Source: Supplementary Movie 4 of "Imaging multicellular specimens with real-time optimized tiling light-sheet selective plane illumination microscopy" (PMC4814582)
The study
The authors build a light-sheet microscope that moves a short, thin light sheet through several positions in each image plane, and test it for 3D imaging of live C. elegans and zebrafish embryos.

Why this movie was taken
It tests imaging of a crowded specimen. It continues Supplementary Movie 3, with the same live embryo (strain OD95) expressing a GFP membrane marker (GFP::PLC∂PH; apparently green) and an mCherry histone nuclear marker (apparently red). The embryo was imaged every 30 min for about 5 h, starting near the 50-cell stage; this file covers time points 6-10. A Bessel light sheet about 0.7 µm thick was tiled at three positions. Layout, as given for Movie 3: upper left, 3D volume rendering; upper right, XY slice; lower left, XZ slice; lower right, YZ slice. There are only five time points, so many frames probably step through slices of one volume rather than through time; slice panels can be nearly black. No clock or scale bar is visible in the frames supplied.

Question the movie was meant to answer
How do membranes and nuclei appear in the whole embryo and in slices along three axes at successive time points, and how well can individual cells be distinguished?

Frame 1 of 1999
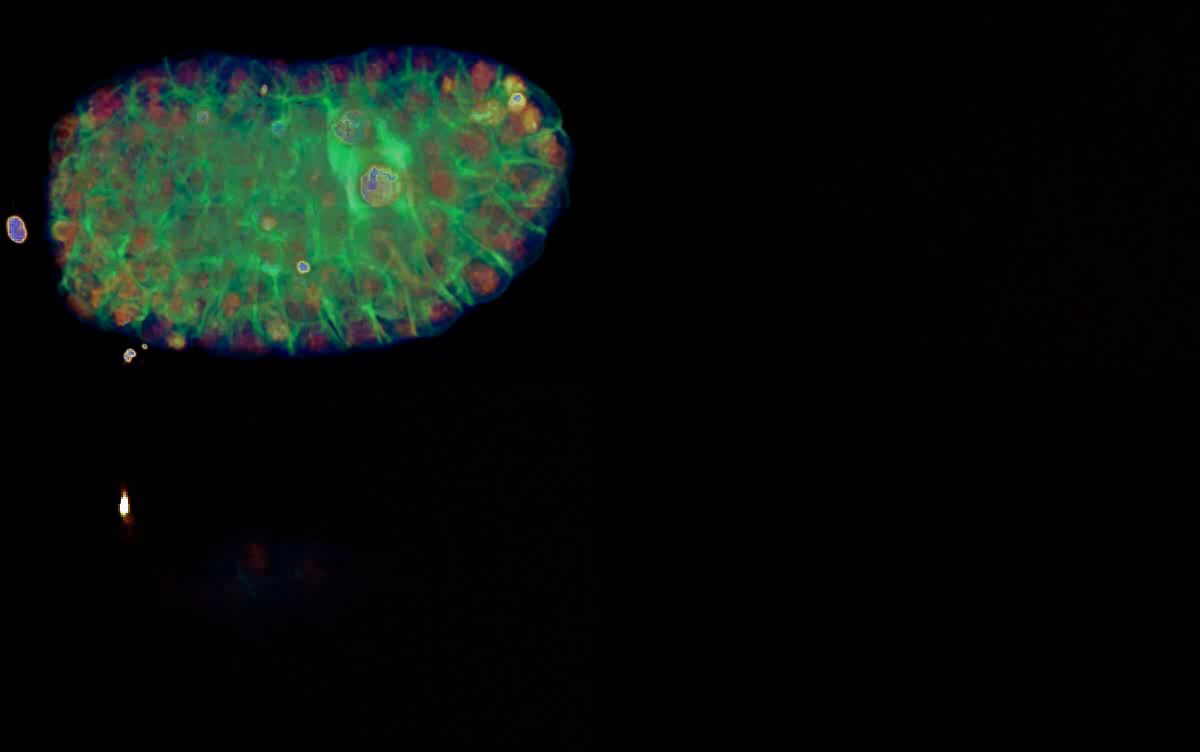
This is a live C. elegans embryo, developing by a largely invariant lineage in which each cell's fate depends on inherited determinants and signals from neighbours. GFP::PLC∂PH binds the lipid PI(4,5)P2 and so traces the plasma membranes, while mCherry histone marks the chromatin. Because the eggshell prevents growth, each division partitions the same volume into smaller cells. In C. elegans, gastrulation meanwhile moves gut, mesoderm and germline precursors inward before the epidermis encloses the embryo. The movie probes whether individual cells can still be told apart as they become this crowded.

By this sixth time point, about 2.5 h past the 50-cell stage, the embryo is already a dense, compact mass. Small nuclei line its periphery, and membranes along one flank run inward from the surface, indicating narrow, elongated cells packed side by side. Deeper membranes overlap into a haze in the whole-volume rendering, so single cells are hard to separate there. Two large, round, very bright nuclei lie within strongly labelled membrane; they are probably the germline precursors Z2 and Z3, which could have more reporter than somatic cells, but this view cannot prove identity. The XZ slice only grazes the embryo's edge, catching a few nuclei and a trace of membrane, while the other slices lie outside the tissue.

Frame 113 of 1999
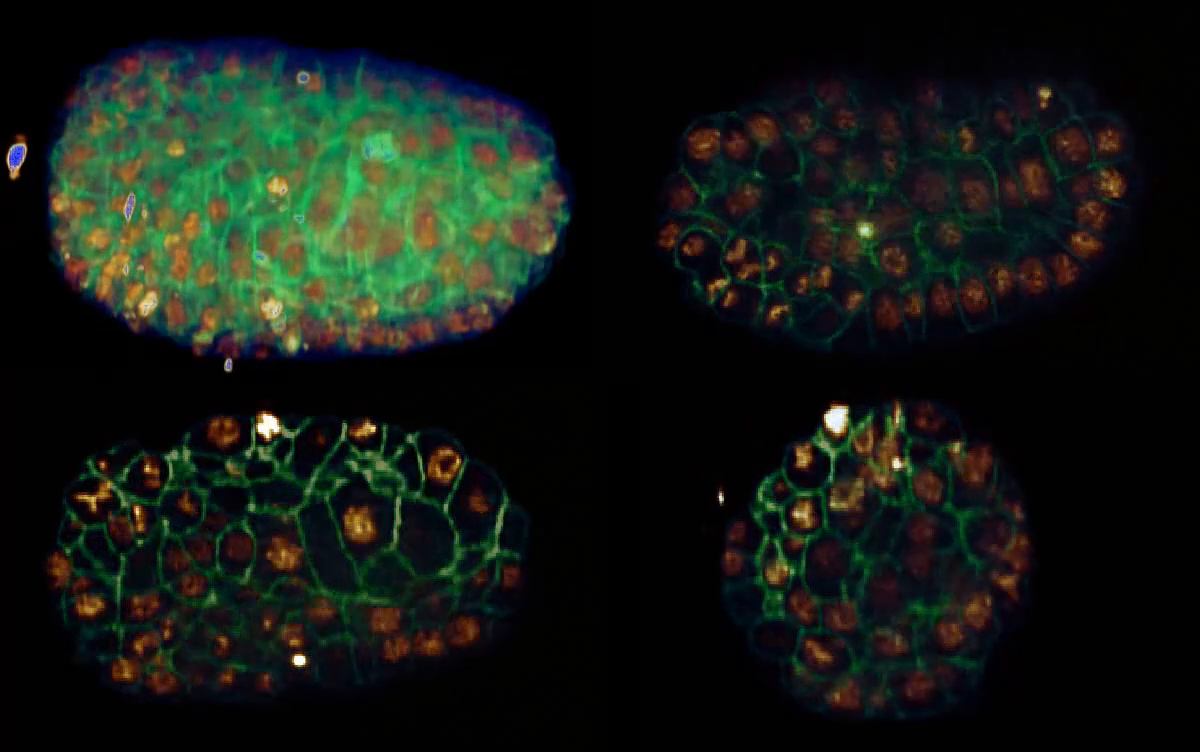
The embryo has probably not developed over this stretch: the slices move from its edge toward its core and the rendering turns, so the new cells reveal anatomy, not growth.

The embryo has sorted its cells into an outer layer around a core. Along one surface, GFP::PLC∂PH outlines tall columnar cells with nuclei mostly near their outer ends, confirming the packing inferred earlier; they are probably epidermal precursors before intercalation. Beneath them lie a few very large cells, one sectioned through its nucleus. Their size and deep position suggest internalised gut precursors, which in C. elegans divide more slowly than their neighbours. Small cells crowd one end, probably the anterior, where neural and pharyngeal precursors gather. Some there have condensed, bar-like chromatin, suggesting mitosis, though single sections cannot confirm it.

Slices separate most cells that the rendering merges. They have not yet shown nuclei matching the supposed Z2 and Z3, so that identification remains unsupported.

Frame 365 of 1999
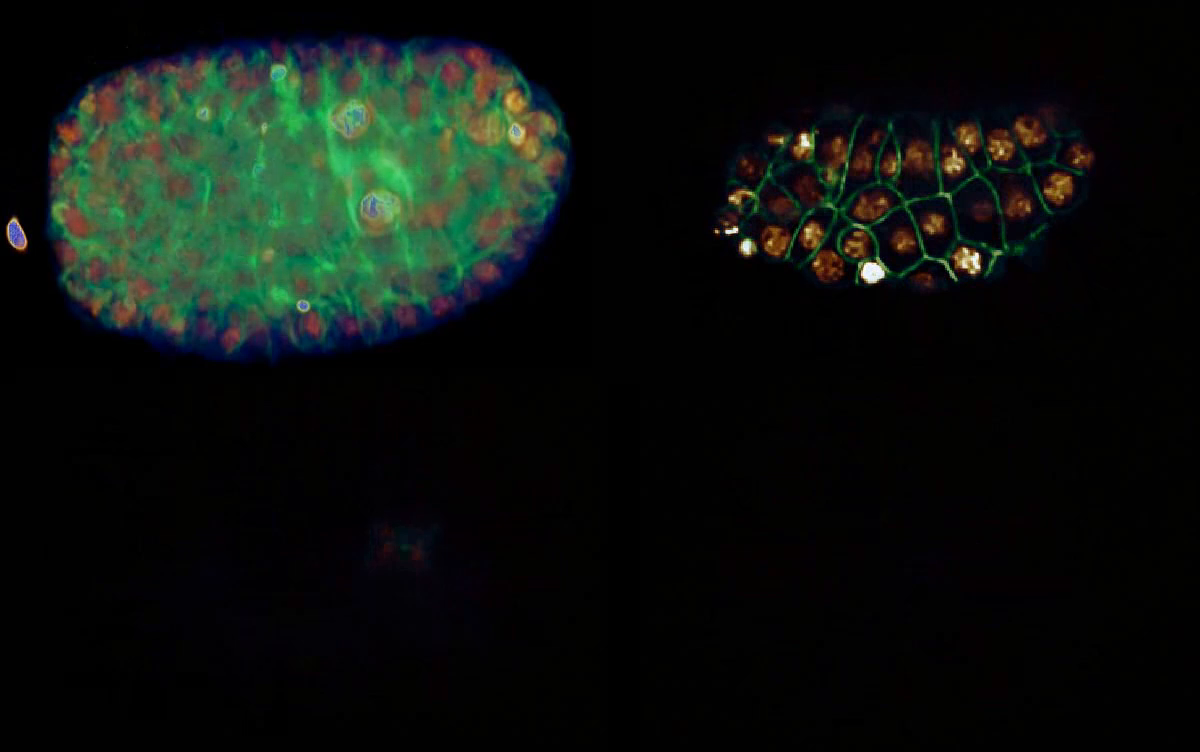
The embryo has set two cells apart deep in its posterior half, and the slices now support calling them the germline precursors Z2 and Z3. As the planes crossed the core, each came up as a large cell with an intense histone signal inside strongly labelled membrane, and one YZ slice cut both together. Their large, round, intact nuclei argue against apoptotic corpses. OD95's reporters use the germline-active pie-1 promoter, so these cells probably retain or make more of both markers while somatic lineages dilute theirs. Large nuclei cluster beside them, the arrangement expected if gut precursors flank the germ cells.

The XY plane now grazes the opposite surface, where closely fitted polygonal cells, some narrow and elongated, form a continuous sheet, probably epidermal precursors. Compact bright bodies at its edge may be corpses or mitotic chromatin. This is apparently still one time point, so it cannot show whether these cells are intercalating.

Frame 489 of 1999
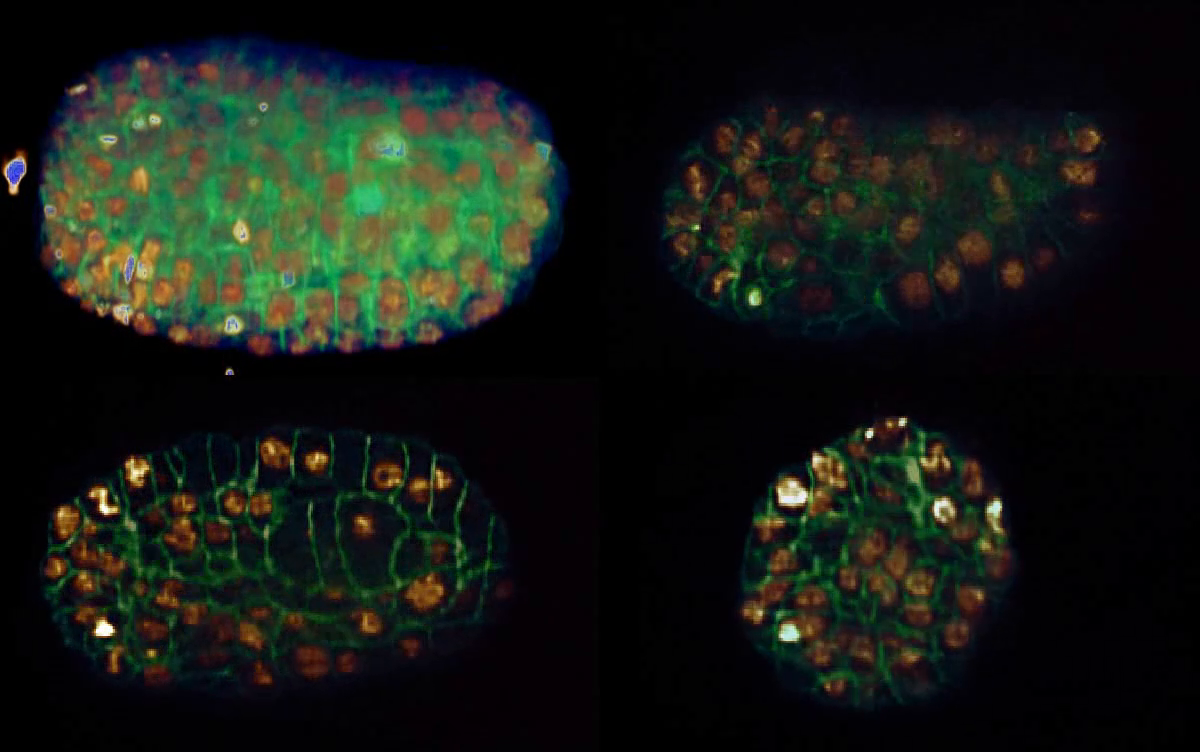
The embryo has now advanced, apparently by 30 min: the rendering changes abruptly and the slices restart at its edge, fitting time point 7. Its outline has hardly changed. Seen from the same side, the future concave flank dips by about 3% of body length, against 2-3% at time point 6, so ventral bending has scarcely progressed. Both germline candidates show at the restart, then one fades from view, probably overlapped by its partner as the rendering turns.

The deep slices strengthen the gut identification. A few large cells, separated by thin cross-walls, lie side by side in an elongated compartment beneath the outer layer, as expected of an intestinal primordium. The first XZ planes, grazing the convex side, cut two rows of columnar cells that meet along a line near the middle of the surface, as left and right dorsal epidermal cells would before they interdigitate. Toward the presumed anterior, cells remain small and tightly packed. Scattered compact, saturated histone bodies there could be apoptotic corpses, since many C. elegans deaths begin around this period, or mitotic chromatin; one time point cannot distinguish them.

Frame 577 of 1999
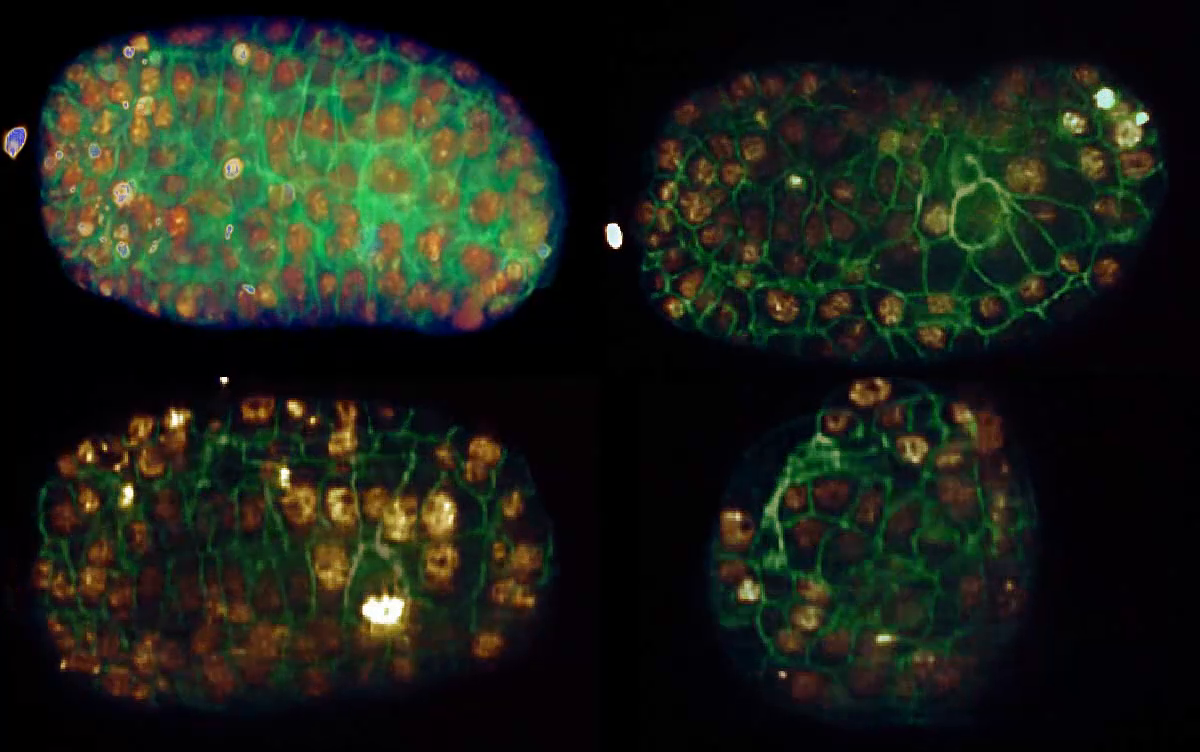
Nothing here shows the embryo developing: the slices are apparently still crossing the volume at time point 7, now through its core, where a germline candidate sits against the probable gut. In XY, an intense nucleus appears, then gives way to the rounded, strongly labelled membrane of its cell, from which thinner membranes of large neighbours fan out. In XZ, large nuclei line up in a row, with others flanking a bright membrane that narrows between them, above the saturated germline nucleus. This close contact fits Z2 or Z3 nestling against the intestinal primordium.

The small bulge on that cell could be an early lobe, as C. elegans germline precursors push lobes into gut cells, but it could equally be the edge of its partner, which I cannot separate clearly.

The flank's dip appears within single XY sections, so it is a real shallow groove. At about 3% of body length it is no deeper than in matching planes of time point 6, so marked bending has not yet begun.

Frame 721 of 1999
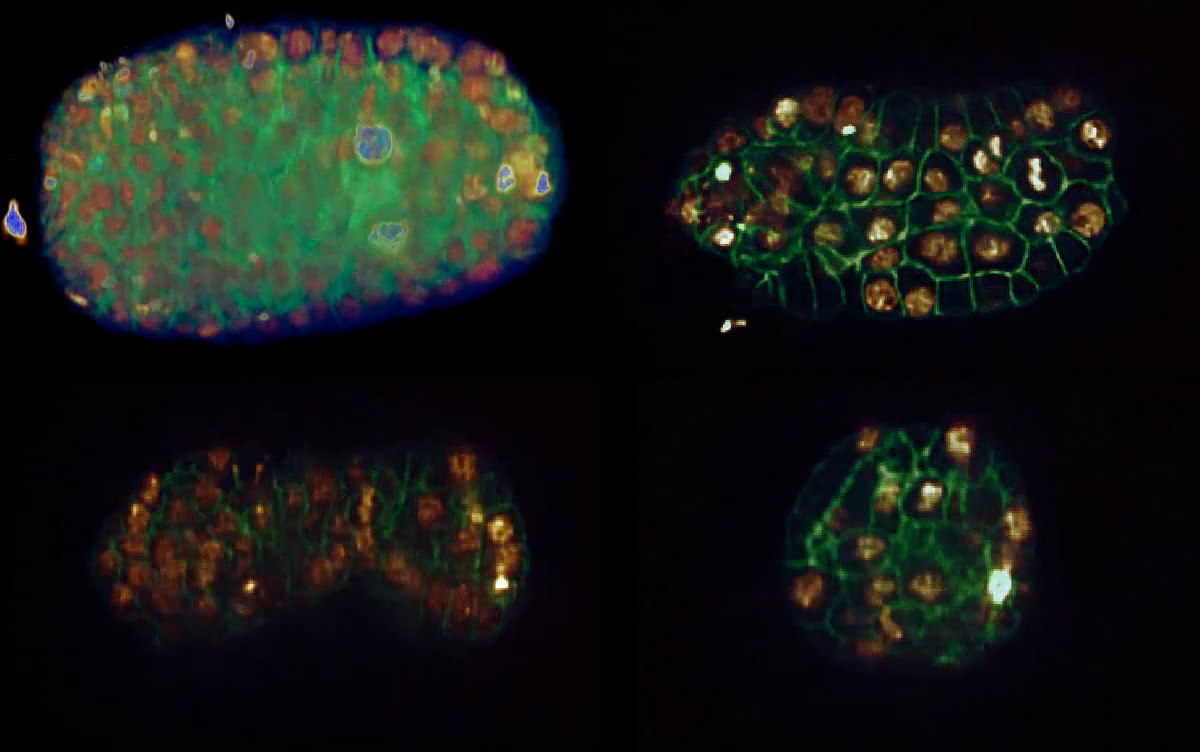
The embryo is apparently still at time point 7, and successive planes now resolve its two germline candidates as touching neighbours. A YZ slice cut both saturated nuclei together, separated by strongly labelled membrane, and the turned rendering shows both again, so the partner had only been hidden by overlap. The small bulge I considered a possible lobe widened in later XY planes into a full cell with its own nucleus, so it was the partner's edge. That cell is a plain oval with its nucleus at the end facing the dip, so planes through its other end lack a nucleus; lobing is unsupported here. Large, paler nuclei flank the pair, strengthening the case for Z2 and Z3 beside the intestinal primordium.

Somatic cells are still dividing near the far surface. In the posterior XY sheet, one rounded cell holds a compact histone bar in otherwise clear cytoplasm across many planes, as a metaphase plate does, and a smaller neighbour holds a similar bar or pair of bars. The XZ slice also shows a notch in the flank, so the dip is real in a second plane, although its deepening has not been seen.

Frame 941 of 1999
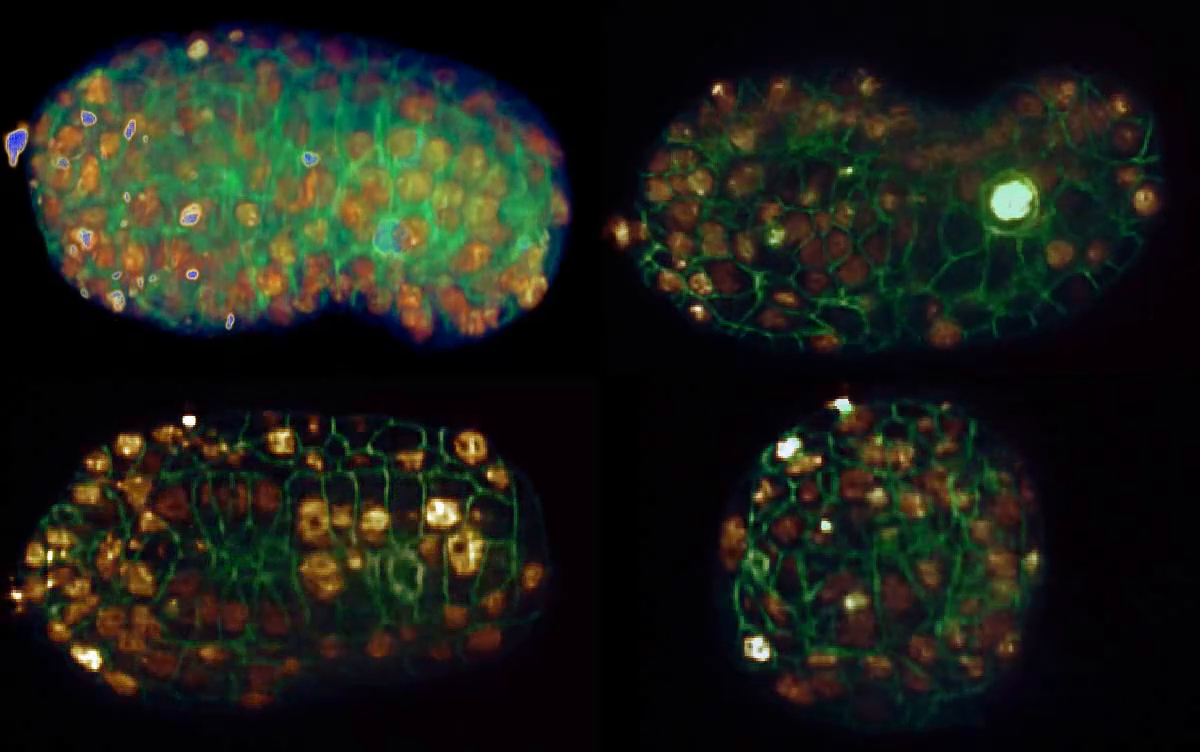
The embryo has advanced again, apparently to time point 8, and is bending: its flank's shallow dip is now a deep cleft in both the rendering and XY, about 7-8% of body length against 3% half an hour before in the same view. In C. elegans, epidermal actomyosin contraction drives the later elongation; whether it has begun here is a guess. The saturated germline candidate lies between this cleft and large, thin-walled probable gut cells. Germ cells normally sit ventral to the gut, so the concave side is probably ventral.

The digestive tract is taking shape inside. In XZ, narrow cells converge on a midline, with nuclei on either side, probably the polarising pharyngeal primordium; behind it, large bright nuclei and cross-walls continue the intestine.

The dorsal epidermis has been rebuilt. Its two rows met near the midline at time point 7; now nearly parallel walls run almost straight across the back. That fits interdigitation, in which two rows of ten cells merge into a single row (PMC8814893), although no cell is seen moving. More compact histone bodies appear anteriorly, fitting rising cell death, but mitosis remains possible.

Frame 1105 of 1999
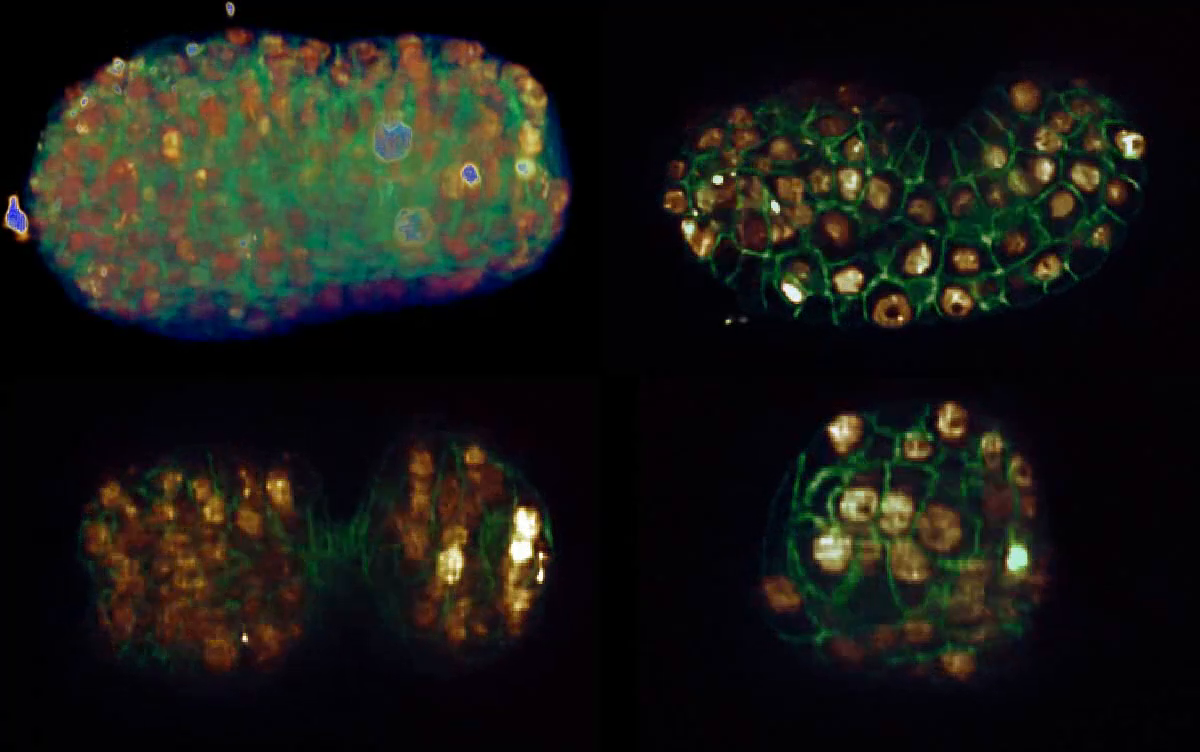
The embryo has probably not advanced past time point 8, but the successive planes show its pharynx organising as an epithelium. Narrow cells converge on a shared centre in YZ and XY as well as XZ, forming a radial rosette. In C. elegans, such cells direct their apical surfaces toward the future lumen; polarity itself is unlabelled here. Behind it, large nuclei line up alongside the germline candidates, continuing the probable intestine.

Each germline candidate keeps its nucleus to one side, while its cytoplasm tapers between gut cells within one closed PLC∂PH outline. Outlines without a nucleus are probably the same cells cut past it; no waist marks off a lobe.

The ventral cleft is truly deep: XZ now cuts head and tail as separate masses joined only by converging membranes, probably narrow ventral cells at the bend. The dorsal epidermis is a thin layer of low cells, roughly half as tall as the columnar row of time point 7, as expected if its cells spread while interdigitating. Beneath it, a large cell with a histone bar across clear cytoplasm is probably in metaphase. Near the flank, XY shows large polygonal cells in rows, probably lateral and dorsal epidermis, while anterior cells remain smaller.

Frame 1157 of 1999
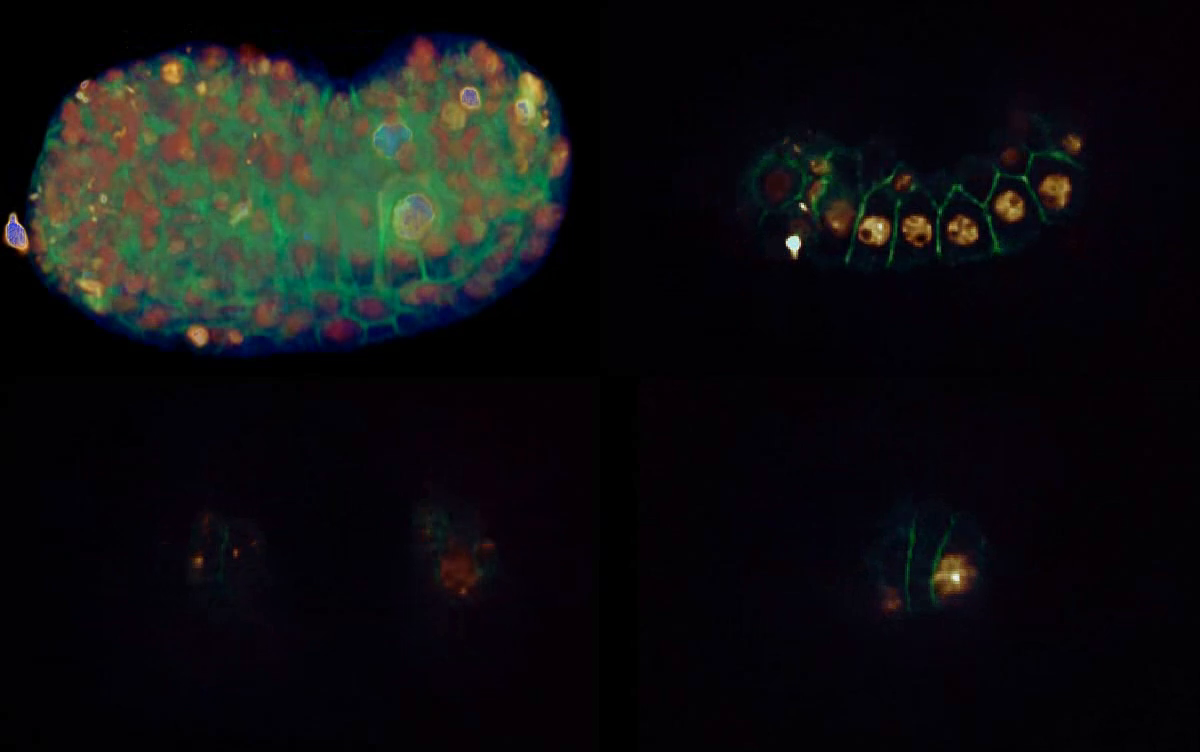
The embryo has probably not developed further here: the planes leave time point 8 through its far flank, and the rendering's turn, not new bending, brings the cleft back into view. That flank's epidermis is organised into a strikingly regular row. In XY, six or so large cells end up in single file along the curve of the body, separated by nearly straight walls. Their lateral position and even spacing suggest seam cells, although PLC∂PH and histone cannot identify fate.

Many of these nuclei hold a round, histone-poor hole, probably the nucleolus, which points to interphase, while a nearby saturated body could still be a corpse or mitotic chromatin.

YZ, nearing one end of the embryo, cuts long parallel cell profiles, mostly without nuclei in that plane. This supports the earlier idea that some epidermal cells have elongated across the body, as in dorsal interdigitation, but their surface is uncertain and no movement is seen.

